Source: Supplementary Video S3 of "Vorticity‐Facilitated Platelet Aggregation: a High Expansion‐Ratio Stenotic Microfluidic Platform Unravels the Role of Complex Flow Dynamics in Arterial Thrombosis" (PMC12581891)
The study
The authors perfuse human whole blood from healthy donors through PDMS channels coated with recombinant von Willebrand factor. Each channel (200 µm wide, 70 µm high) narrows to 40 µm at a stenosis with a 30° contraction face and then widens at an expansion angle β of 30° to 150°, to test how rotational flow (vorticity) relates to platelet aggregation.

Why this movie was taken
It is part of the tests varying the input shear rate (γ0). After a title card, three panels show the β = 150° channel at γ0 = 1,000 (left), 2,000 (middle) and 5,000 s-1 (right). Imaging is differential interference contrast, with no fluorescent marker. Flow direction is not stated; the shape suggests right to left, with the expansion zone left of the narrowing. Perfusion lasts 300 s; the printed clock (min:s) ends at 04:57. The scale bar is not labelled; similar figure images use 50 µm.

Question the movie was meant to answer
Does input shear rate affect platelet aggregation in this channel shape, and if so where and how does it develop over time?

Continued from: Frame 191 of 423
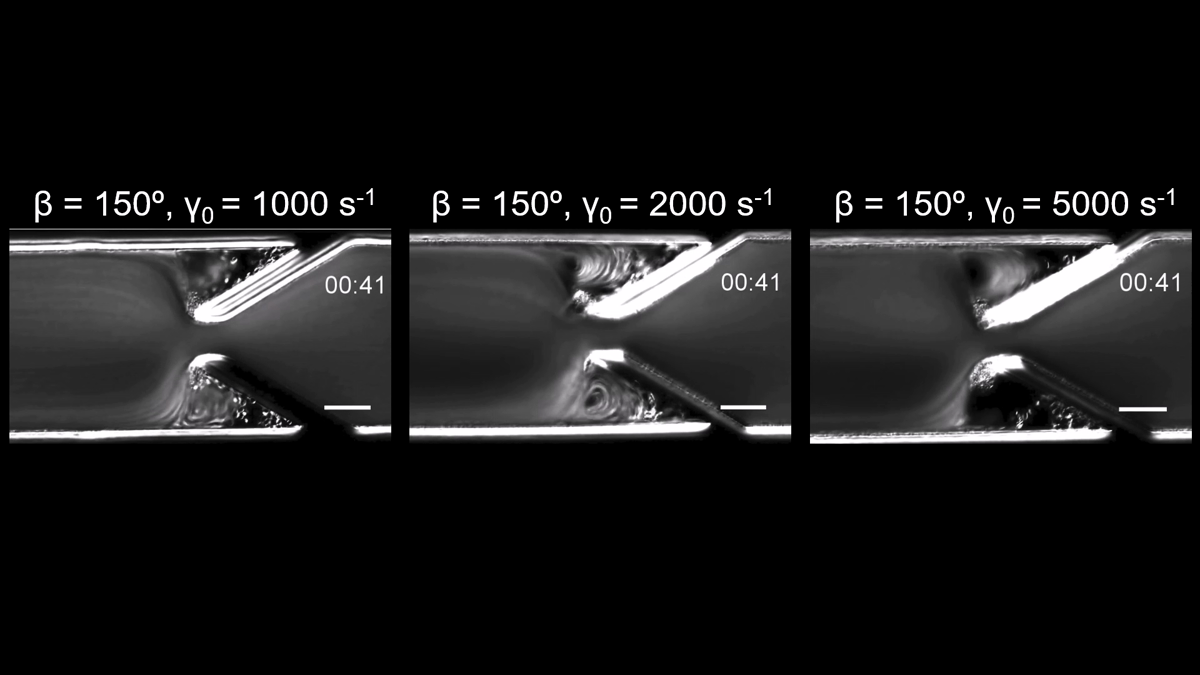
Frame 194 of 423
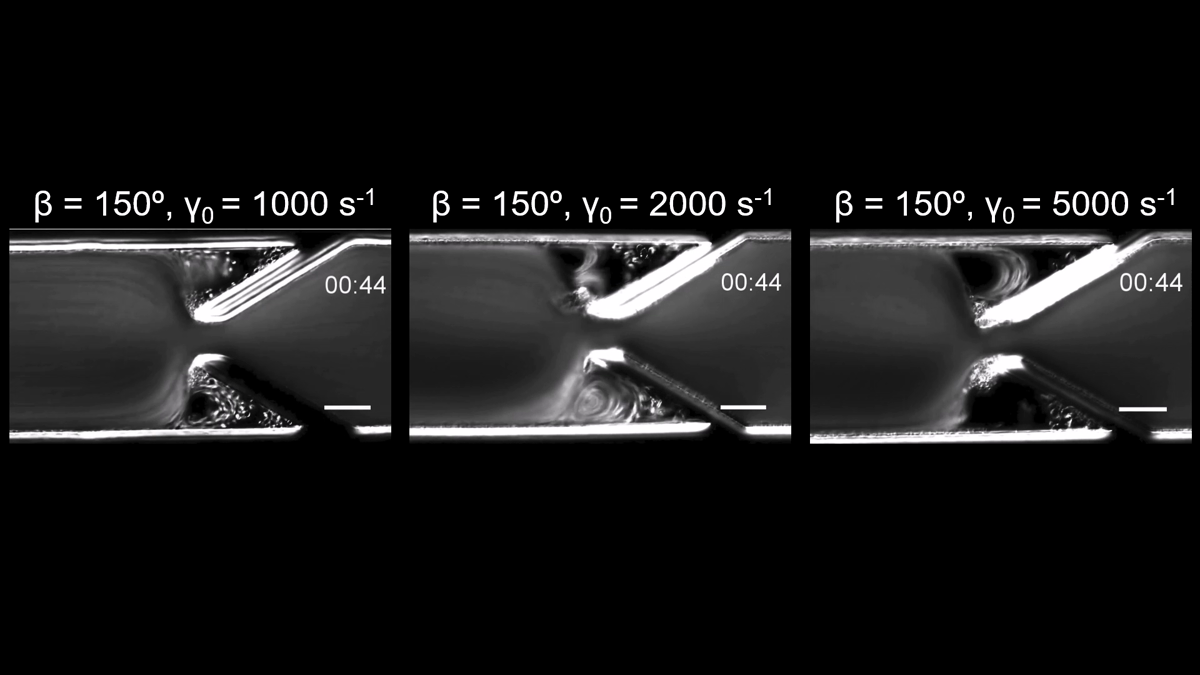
The platelet aggregate at the upper 2,000 s⁻¹ tip has lodged firmly rather than tearing away, and it is beginning to act as an obstacle. It stays put from 00:41 to 00:44 while its grainy, blurred downstream part reaches slightly further into the expansion. Drag may be stretching it, or new platelets may be joining its trailing side; the change is too small to separate these. Its survival suggests αIIbβ3 bridges now reinforce the GPIbα–VWF bonds, though this is inferred.

The eddy beside it thins to a narrow band of cells, and by 00:44 some of these curl close behind the clump. The aggregate may be diverting flow there, but this pocket emptied before the clump arrived, so ordinary cell exchange could also explain it. The lower tip keeps its small tag without regrowing its lost clump.

Deposits at 5,000 s⁻¹ hold while their eddies are largely empty. At 1,000 s⁻¹ the lower eddy's core clears, leaving circulating grains around it, and the tip deposits barely change.

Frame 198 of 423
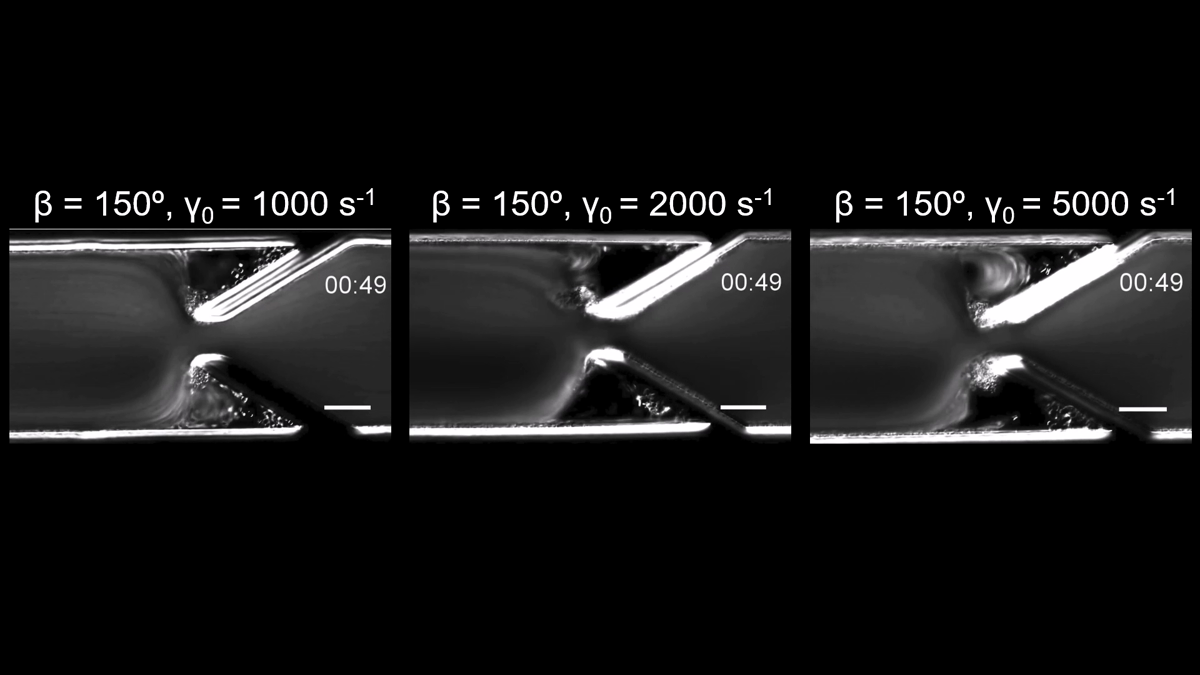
The eddy behind the lower 2,000 s⁻¹ tip has lost nearly all its visible cells, while the platelet deposits at both tips stay attached. Its core clears first, by 00:45, then the outer orbits thin until only a loose group remains in the far corner by 00:49. Blood skimmed from the wall probably feeds this eddy; in simulations of other stenotic channels that layer is poor in red cells but has a high flux of platelets (PMC7739908). An eddy that looks empty could therefore still carry platelets too fast or faint to see.

The upper 2,000 s⁻¹ aggregate keeps its shape and place without clear growth, so its bonds are holding. The lower tag survives but looks slimmer by 00:49, perhaps through small losses or reorientation in the flow.

At 1,000 s⁻¹ the lower deposit fills out into a compact, closely packed clump while cells re-enter the eddy beside it, and the upper eddy empties. At 5,000 s⁻¹ the lower cluster broadens slightly beside a nearly empty eddy. Aggregates therefore grow next to both full and empty eddies, so short-term eddy filling does not track their growth.

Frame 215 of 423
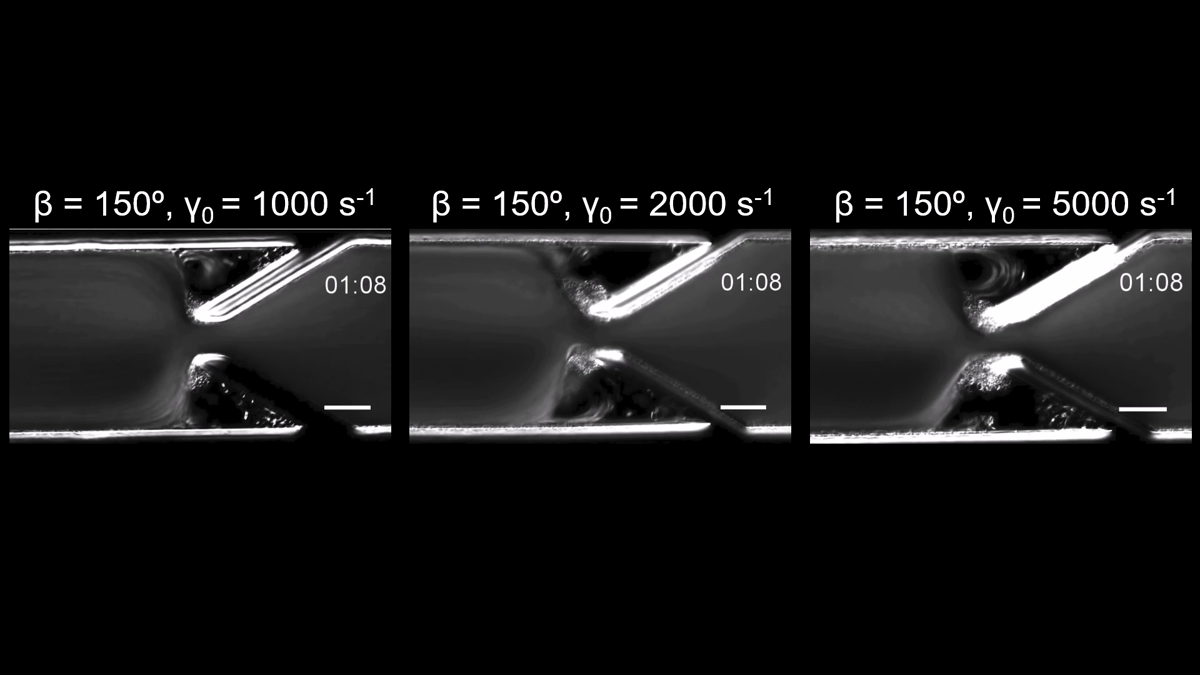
Platelet aggregates are now growing at both tips at 5,000 s⁻¹. The upper deposit, a thin wedge at 00:49, rounds out by 00:59 and stays larger, and grains also roughen the throat-facing edge around 01:01–01:04. The lower aggregate spreads along the boundary between jet and eddy rather than filling the nearly empty pocket. A short string of grains trails from it at 01:01–01:04 but is largely gone by 01:08, so shear probably tears off or folds back its weakest part. Growth along this boundary fits jet-supplied platelets joining by GPIbα–VWF capture and αIIbβ3 bridging, though the molecules are inferred.

At 2,000 s⁻¹, the lower tip rebuilds: its slim tag becomes a grainy clump by 01:08, showing that loss did not end recruitment there. The upper aggregate also looks broader by then. The lower eddy refills at 00:52 before this regrowth, but that order alone does not show cause.

At 1,000 s⁻¹, the deposits change little while the lower eddy thins again.

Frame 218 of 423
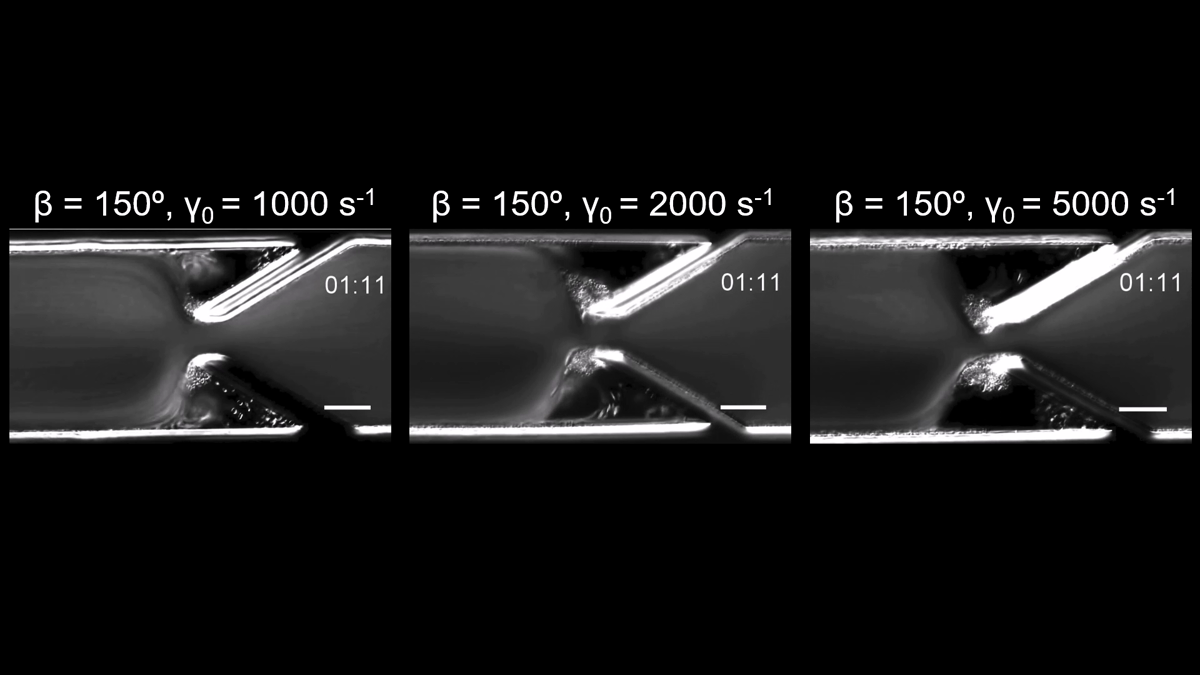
Platelet aggregates at 2,000 s⁻¹ are spreading along the edges of the jet over these three seconds, while those at 1,000 and 5,000 s⁻¹ hold their size. The upper 2,000 s⁻¹ mass changes from a rounded clump to a looser, grainier one whose outline is about a third larger, reaching along the jet. Drag may be stretching it, or platelets may be joining its downstream side; a focus shift could also contribute. Grains also trail from the rebuilt lower clump along the boundary between jet and eddy by 01:11.

The fluid beside them turns over much faster. At 2,000 s⁻¹ the lower eddy loses its visible cells by 01:09–01:10 and regains some by 01:11, yet the clump on that tip stays put. At 5,000 s⁻¹ the upper eddy's circulating cells thin out, and a loose group near the side wall below the lower aggregate is gone by 01:10, so those cells were not firmly bound to it.

At 1,000 s⁻¹ the lower-tip deposit keeps its closely packed grains as nearby cells move, which fits platelets bonded to one another, probably through αIIbβ3, rather than passive trapping.

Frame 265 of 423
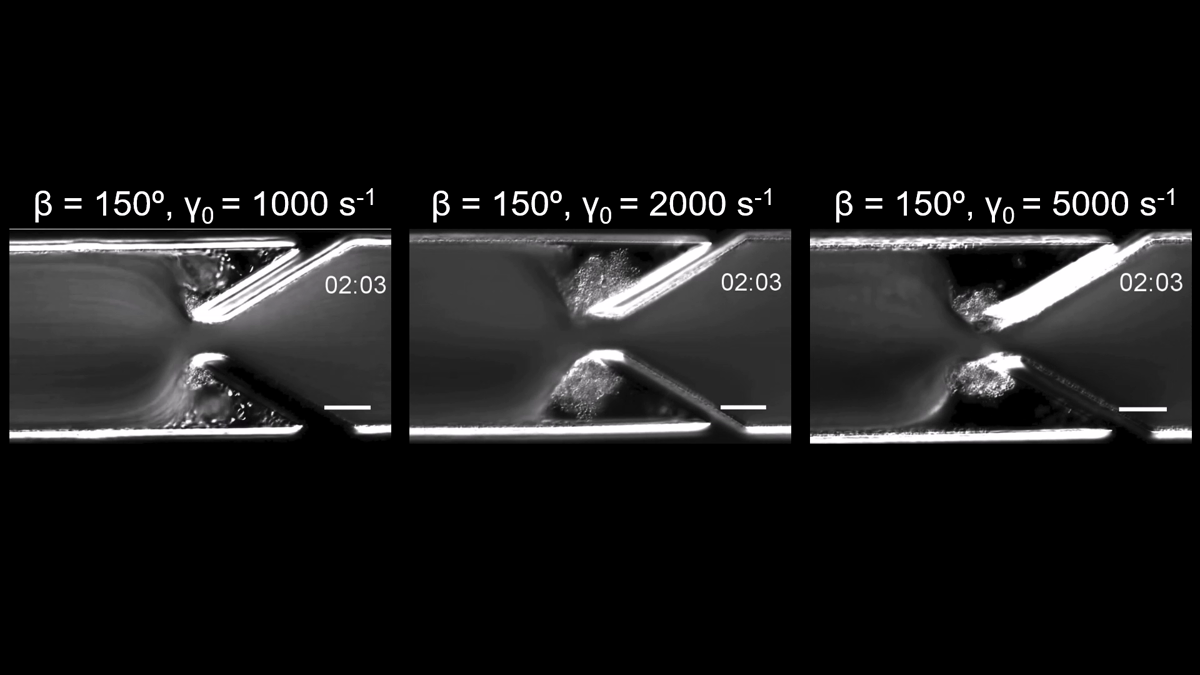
Platelet aggregation has accelerated most at 2,000 s⁻¹, where both tip deposits grow into rounded masses occupying much of their pockets. The lower clump enlarges steadily, sending grains along the jet-eddy boundary at 01:29, then filling in behind them; by 02:03 loose grains nearly reach the side wall. The eddy still turns at 01:20 but is no longer discernible by 01:46, so the aggregate is probably displacing it. Gradual growth on both sides fits platelet recruitment rather than another lodged clump. Captured platelets probably add binding surface and release ADP and thromboxane, which sheltered fluid could retain. The lower mass looks smoother toward the jet and looser toward the pocket, perhaps because shear strips weak attachments.

At 5,000 s⁻¹, growth is more modest, with the upper aggregate clearly larger by 02:03; the jet wavers from 01:29 to 01:54, and fluctuating drag may limit retention. At 1,000 s⁻¹, eddies persist and deposits stay small. So far the response peaks at intermediate shear, though these are single runs.

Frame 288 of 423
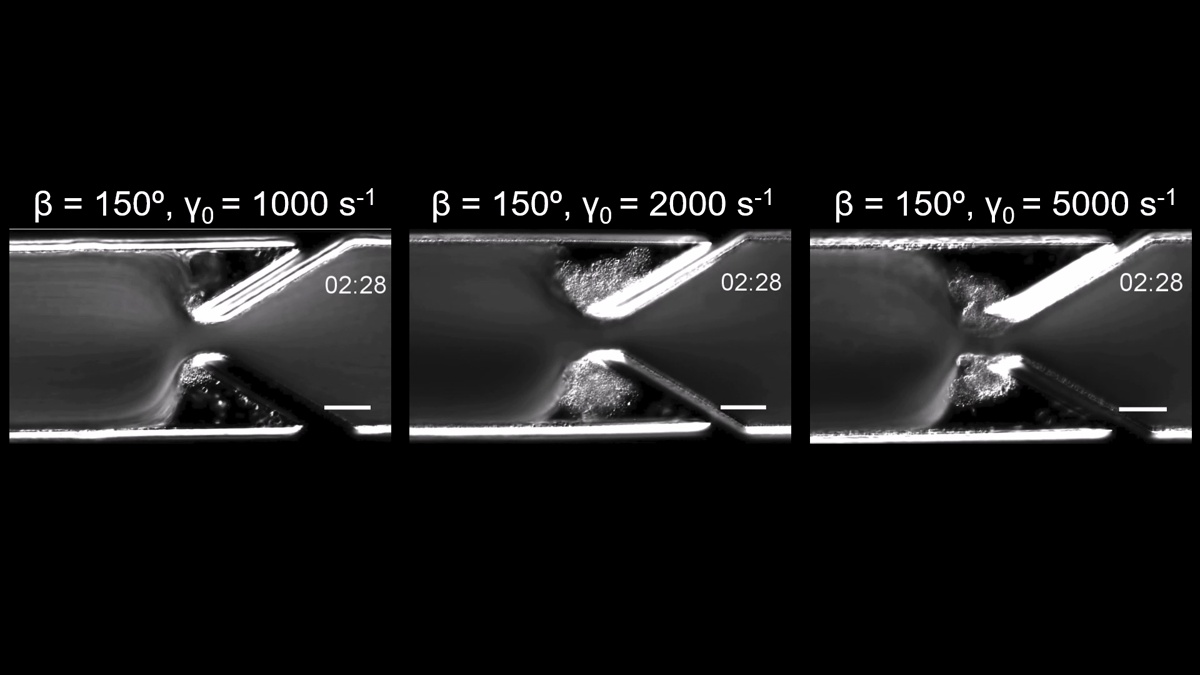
Platelet aggregates keep growing at 2,000 s⁻¹ on both sides, each by roughly a fifth in outline. The upper mass spreads from the tip into the pocket along the back of the constriction, most clearly from 02:19 to 02:28, and the lower one rounds out deeper into its pocket while its grains look more evenly packed. At about 02:20 the upper mass briefly shortens along the jet and curved cell paths reappear beside it, so the fluid there still recirculates when the mass leaves it room. Growth into sheltered fluid probably reflects platelets delivered at the jet edge being retained where drag is low.

At 5,000 s⁻¹, the upper aggregate is remodelled: compact until about 02:16, it becomes looser and extends further downstream by 02:28, so drag may be stretching it as platelets join. The lower mass stays anchored and enlarges slowly while the jet's edge wavers, which fits gain outpacing loss.

At 1,000 s⁻¹, the small deposits persist with little net growth. The lower eddy turns until about 02:12, then loses its visible cells by 02:24, while the upper eddy persists. Ring-like cells, probably red cells, pass beside the lower deposit without being retained, suggesting selective platelet adhesion rather than trapping.

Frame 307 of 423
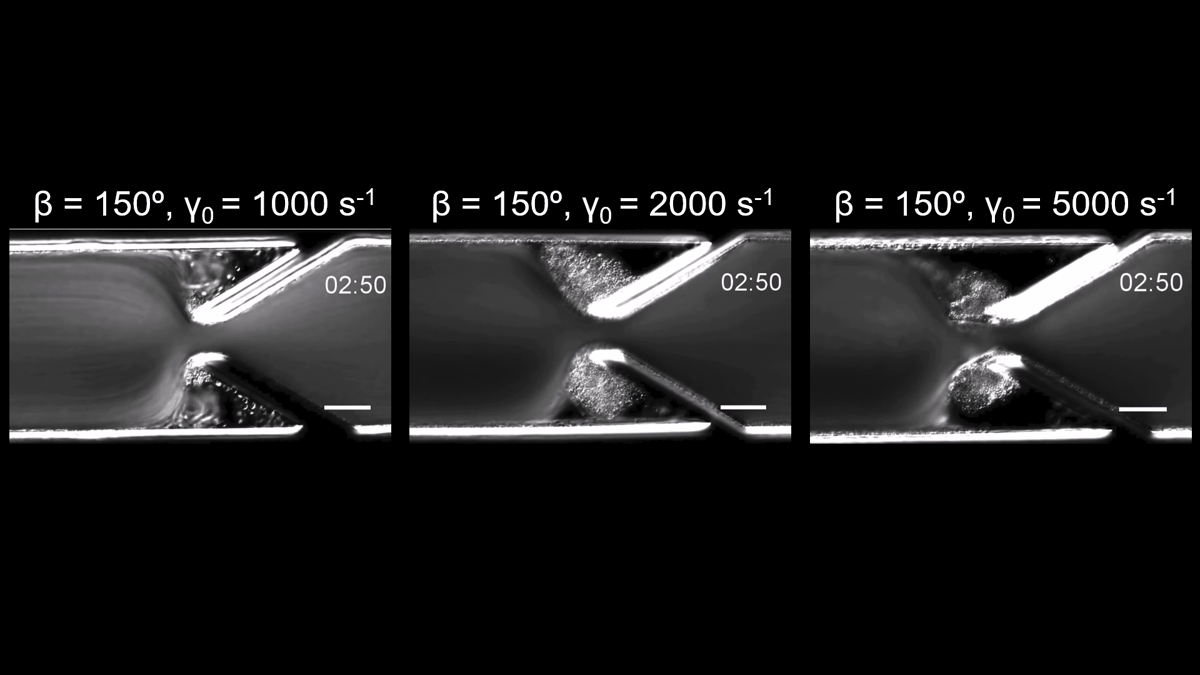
The platelet aggregate on the upper tip at 2,000 s⁻¹ now spans most of the way to the side wall, filling the downstream part of its pocket. Its front extends between 02:38 and 02:50 and becomes smooth along the jet, so platelets are probably joining there while shear trims loose ones. The lower mass holds its size and becomes rounder, perhaps settling into a lower-drag shape.

At 5,000 s⁻¹, the lower aggregate changes from a ragged clump to a compact, rounded mass by 02:43–02:50. Continued recruitment, flow-driven packing and αIIbβ3-linked platelet contraction could all contribute. The upper one sends a loose fringe into the jet at 02:38, but only a thin strip along its edge remains by 02:43, suggesting that drag folds or strips projections.

At 1,000 s⁻¹, the lower eddy refills and visibly turns from 02:35, so its earlier emptying was temporary. Its small deposits barely change, showing again that abundant circulating cells do not by themselves build an aggregate.

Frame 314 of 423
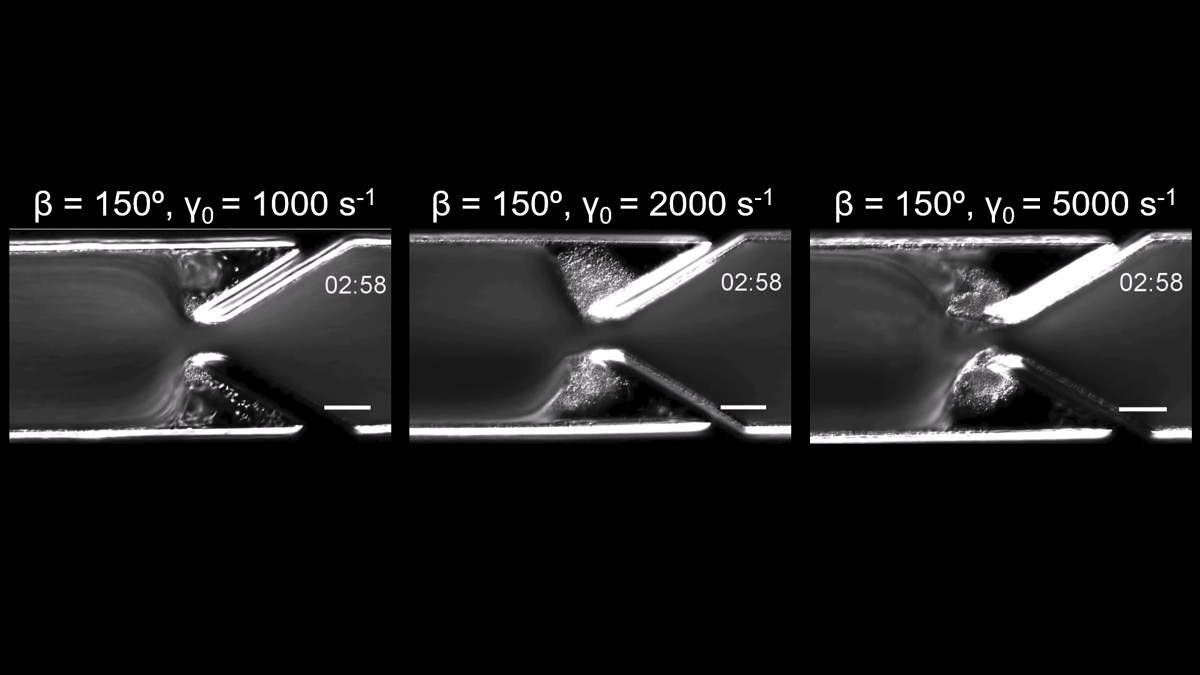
The lower platelet aggregate at 2,000 s⁻¹ breaks down partly and loses much of its reach into the pocket. A rounded clump at 02:50, it spreads until grains touch the side wall at 02:54. About a second later its deeper half is gone, and what remains is smeared along the edge of the jet as a wedge that the blood follows in a smooth curve. By 02:58 that wedge has drawn back from the wall. Contraction would be expected to pull grains inward over longer times, so a one-second change fits bonds failing and material being swept out, although no separate fragment is resolved. The upper mass still spans most of its pocket, and its jet-facing edge is straighter, which fits shear trimming weakly held platelets.

At 1,000 s⁻¹, the lower eddy's core clears by 02:52–02:56 while cells keep orbiting it, then partly refills by 02:58. The tightly packed tip deposits beside both eddies stay put without clear enlargement, so circulation and stable adhesion remain separate processes here.

At 5,000 s⁻¹, both aggregates hold while the upper edge of the jet wavers, suggesting that their attachments withstand fluctuating drag.

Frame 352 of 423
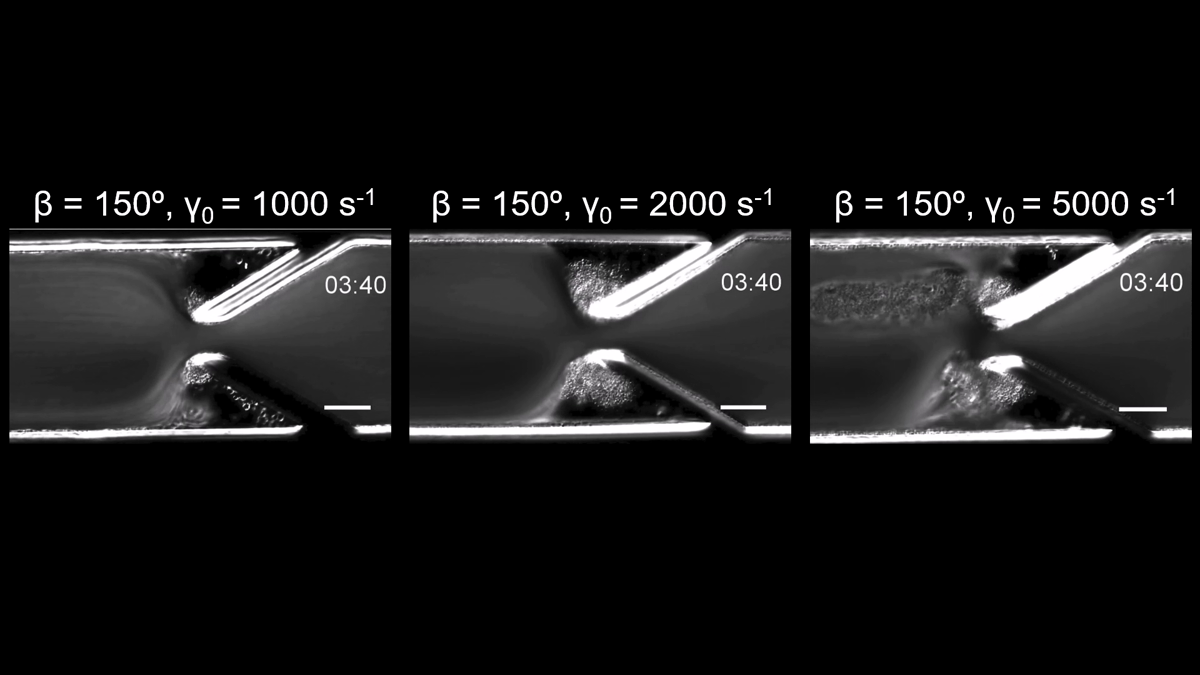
Platelet aggregates at 5,000 s⁻¹ have entered a phase of sudden extension and breakage. Between 02:59 and 03:00, after grains streak through a disturbed jet, the upper one gains a grainy tail reaching far downstream. One second is too fast for one-by-one recruitment; an upstream aggregate may have lodged, or drag may have drawn out a loosely bound mass. The tail is mostly gone by 03:20, leaving a lump against the tip mass. Between 03:25 and 03:26 that lump leaves and a strand about 100 µm long appears just downstream, so the strand is probably the same material pulled off. Its grain pattern creeps only a micrometre or two per second to 03:40 with fast blood on both sides, so it is probably anchored to the floor or ceiling, where VWF could hold it. The lower mass gains a loose lobe downstream by 03:40.

At 2,000 s⁻¹ the lower mass has lost about a quarter or more of its outline by 03:05, then regrows slightly. The upper mass loosens on its sheltered side at 03:25–03:29: separate grains scatter through the pocket and disappear by 03:31, which fits platelets unbinding rather than contraction. My earlier view that the response peaks at 2,000 s⁻¹ held only for that stage, because 5,000 s⁻¹ now carries the larger masses. At 1,000 s⁻¹ deposits stay small while pocket cells come and go.

